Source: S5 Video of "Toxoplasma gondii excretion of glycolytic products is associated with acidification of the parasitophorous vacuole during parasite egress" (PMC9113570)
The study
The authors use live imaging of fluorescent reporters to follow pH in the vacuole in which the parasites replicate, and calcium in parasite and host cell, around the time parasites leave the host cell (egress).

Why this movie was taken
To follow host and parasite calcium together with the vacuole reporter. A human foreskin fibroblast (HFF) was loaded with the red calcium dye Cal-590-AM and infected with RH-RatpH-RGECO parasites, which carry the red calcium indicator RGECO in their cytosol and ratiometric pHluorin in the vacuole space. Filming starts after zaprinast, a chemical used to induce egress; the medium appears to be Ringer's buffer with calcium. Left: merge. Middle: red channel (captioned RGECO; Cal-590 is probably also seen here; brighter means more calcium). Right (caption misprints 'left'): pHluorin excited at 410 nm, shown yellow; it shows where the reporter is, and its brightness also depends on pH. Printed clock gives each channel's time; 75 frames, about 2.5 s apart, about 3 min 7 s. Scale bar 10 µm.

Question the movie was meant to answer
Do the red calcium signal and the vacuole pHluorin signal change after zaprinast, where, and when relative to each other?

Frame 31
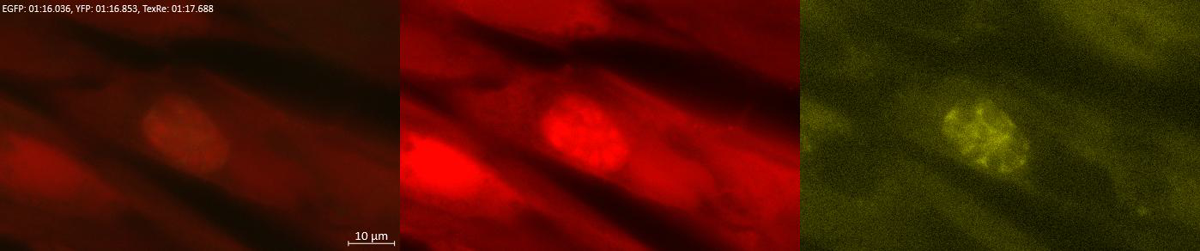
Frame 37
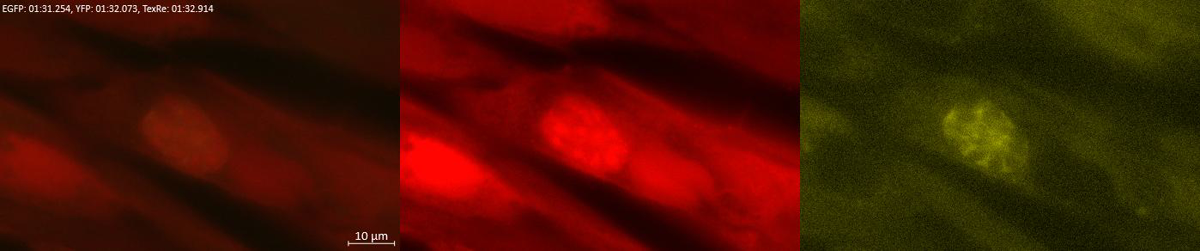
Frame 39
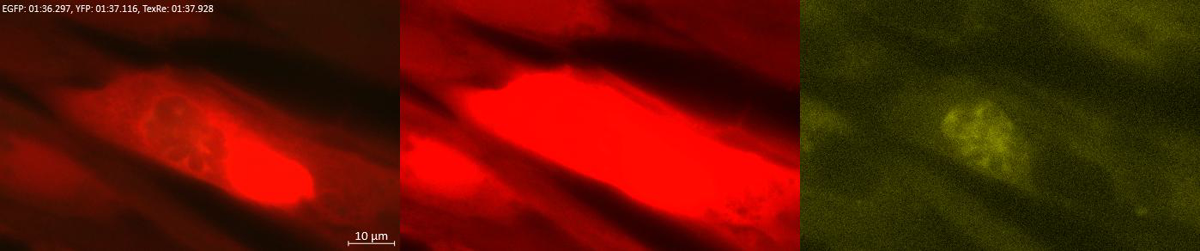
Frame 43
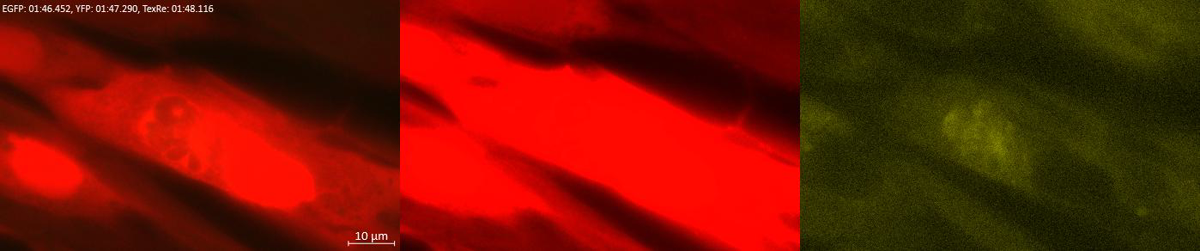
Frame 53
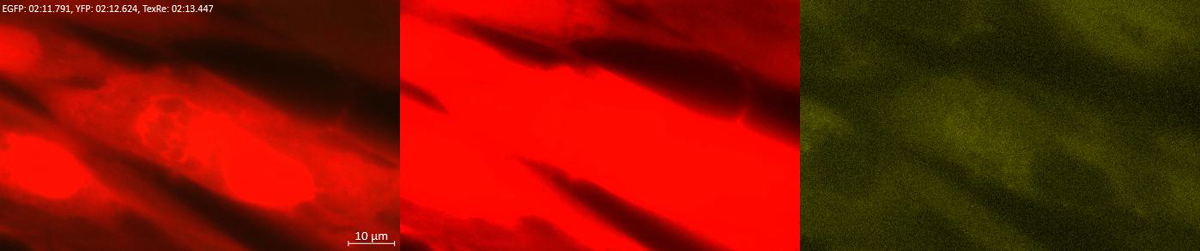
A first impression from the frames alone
Host calcium surge and start of vacuole reporter loss coincide within about one frame, long after the parasites' own calcium rise. The frames show vacuole pHluorin roughly steady relative to the host until about 1:29. It starts to fall at 1:32–1:34, and the host's red signal jumps by 1:36. Parasite calcium had been high for about a minute by then. One event may open the vacuole membrane and flood the host with calcium. It could be vacuole contents or pores reaching the host, or a parasite injuring host membranes. Alternatively, the host surge may destabilise the vacuole. The coincidence is seen; the shared cause is inferred. The long delay also suggests that high parasite calcium is not sufficient by itself for immediate permeabilisation.

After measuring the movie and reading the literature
Parasite vacuole leaks as host calcium surges
In the one infected cell filmed, about a minute after the parasites' own calcium rose, the reporter filling their vacuole began to be lost within one 2.5-second frame of a host calcium surge, as the authors already report, and the first signal outside the vacuole appeared at the end facing the host nucleus.

What could not be tested comes first. One infected cell was filmed (1 of 1), at 2.5 s per frame, without a 470 nm channel. None of the four other movies shows host calcium. The cause is therefore not tested here.

Toxoplasma parasites leave a host cell by opening the vacuole around them and then the cell. The first reader noted that loss of the vacuole reporter and the host calcium surge begin together, long after the parasites' own calcium rise. That is correct for this cell. Parasite calcium climbs over frames 4-15 and stays high. Host red beside the vacuole jumps from 93 to 243 between frames 37 and 38. Whole-vacuole reporter signal breaks at frame 36.4. Drift, repeated frames, focus and saturation do not explain it.

Outside the vacuole, reporter-channel signal appears beyond the nucleus-facing tip at frame 37 (3.7 SD) and grows to 7.3 and 10.6 SD. It held at 3.2-4.8 SD in 9 of 9 mask and correction variants, and 0 of 200 distant boxes matched it. A saturating neighbour nucleus gave little bleed-through.

Other measurements weaken the order. A small nuclear calcium step is already present at frame 37; further from the vacuole edge the frame-37 signal falls to 2.0-3.7 SD; the vacuole pattern moves at the tip at those frames; and regional onset fits disagree, from frame 32.6 to 39.2. So first leakage is not clearly later than the surge, and may lead by about one frame. Simultaneous onset remains possible.

My reading is that the vacuole opens locally as the host floods with calcium. A shared cause is inferred. The source paper supplies the support: the host rise is blunted without medium calcium and absent in 12 cells with immobilised PLP1-deficient parasites.

The paper already reports the coincidence, citing this movie, and Fig 4C left probably plots this cell. Fig 3F shows the delay and Fig 8 the shared PLP1 model. It also says host calcium always precedes rupture, by about 20 s on average across 29 wild-type vacuoles (Fig 4F). Half-loss here is about 16 s after the surge, which agrees. The only difference is first leakage, in one cell, by a different criterion.

The nearest outside result is in malaria parasites, whose vacuole ruptures at a single site. What remains new is small: the place and timing of the first outside signal in one cell. Two of three neighbouring-cell regions also surged 7-13 s later without visible vacuole loss. The finding is real but known.

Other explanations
1. Host surge destabilises the vacuole (15%). For: the paper always scores host rise before rupture (Fig 4F, mean about 20 s); host nucleus ramps slowly beforehand and steps slightly at frame 37. Against: outside signal is detected at frame 37, before the large surge.
2. Early 410 nm fall is acidification, not release (20% for the first frames; not for the whole loss). For: Fig 4C shows pH falling at this time; no 470 nm channel here. Against: acidification inside cannot add signal outside, and the pattern finally vanishes.
3. Red bleed-through or calcium-linked autofluorescence (5-10%). Against: neighbour-nucleus control and small red change at frame 37. A slow gain of about 2 units does occur in the neighbour, so later plume values are partly inflated.
4. Parasite movement or focus pushes vacuole light outward (15% for frame 37). For: tip pattern moves at frames 35-38, and the frame-37 signal weakens with distance from the edge. Against: distant sharpness unchanged; frame 38 still 4.1-8.2 SD with a 12 px gap.
5. General fibroblast response to zaprinast coinciding by chance (10%). For: a neighbouring cell also ramps, and 2 of 3 neighbour regions surge. Against: those are 7-13 s later and the paper finds dependence on PLP1 or motility.

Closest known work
NEAREST: PMC9113570 (source, opened): the same event and coincidence, the same delay, calcium from the medium, PLP1/motility dependence. What is left as new: where the first outside signal appears and that it is not later than the surge, in 1 cell.
PMC13183284 (opened): Plasmodium falciparum vacuole membrane ruptures at a single site that then expands; so a local first opening is known in a relative. Different parasite; in the passages read no host calcium comparison.
PMC4223073 (opened): PLP1-dependent membrane permeabilisation of Toxoplasma-infected cells by propidium iodide in fixed cells; no timing against host calcium.
PMC12611264 (opened): states parasites take up calcium during host signalling and that extracellular calcium is needed for timely egress; its reference list includes Vella 2021 (Cell Calcium), which I could not open.
PMC5618198 (opened): review of perforin-like proteins; background.

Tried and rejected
Merge green channel as a second pHluorin readout: contaminated by red after the surge. Red-only panel for onset: saturated. Tip-end dimming from frame 32.6 as first leakage: no outside signal until frame 37 and the tip moves. Hinge onset of the plume at 35.4 as proof of a longer lead: not used, because frames 35-36 show no signal above noise. S1-S4 as repeats: no host calcium. Search for calcium waves around Toxoplasma-infected cells: no direct match; neighbour surges left as a side observation.

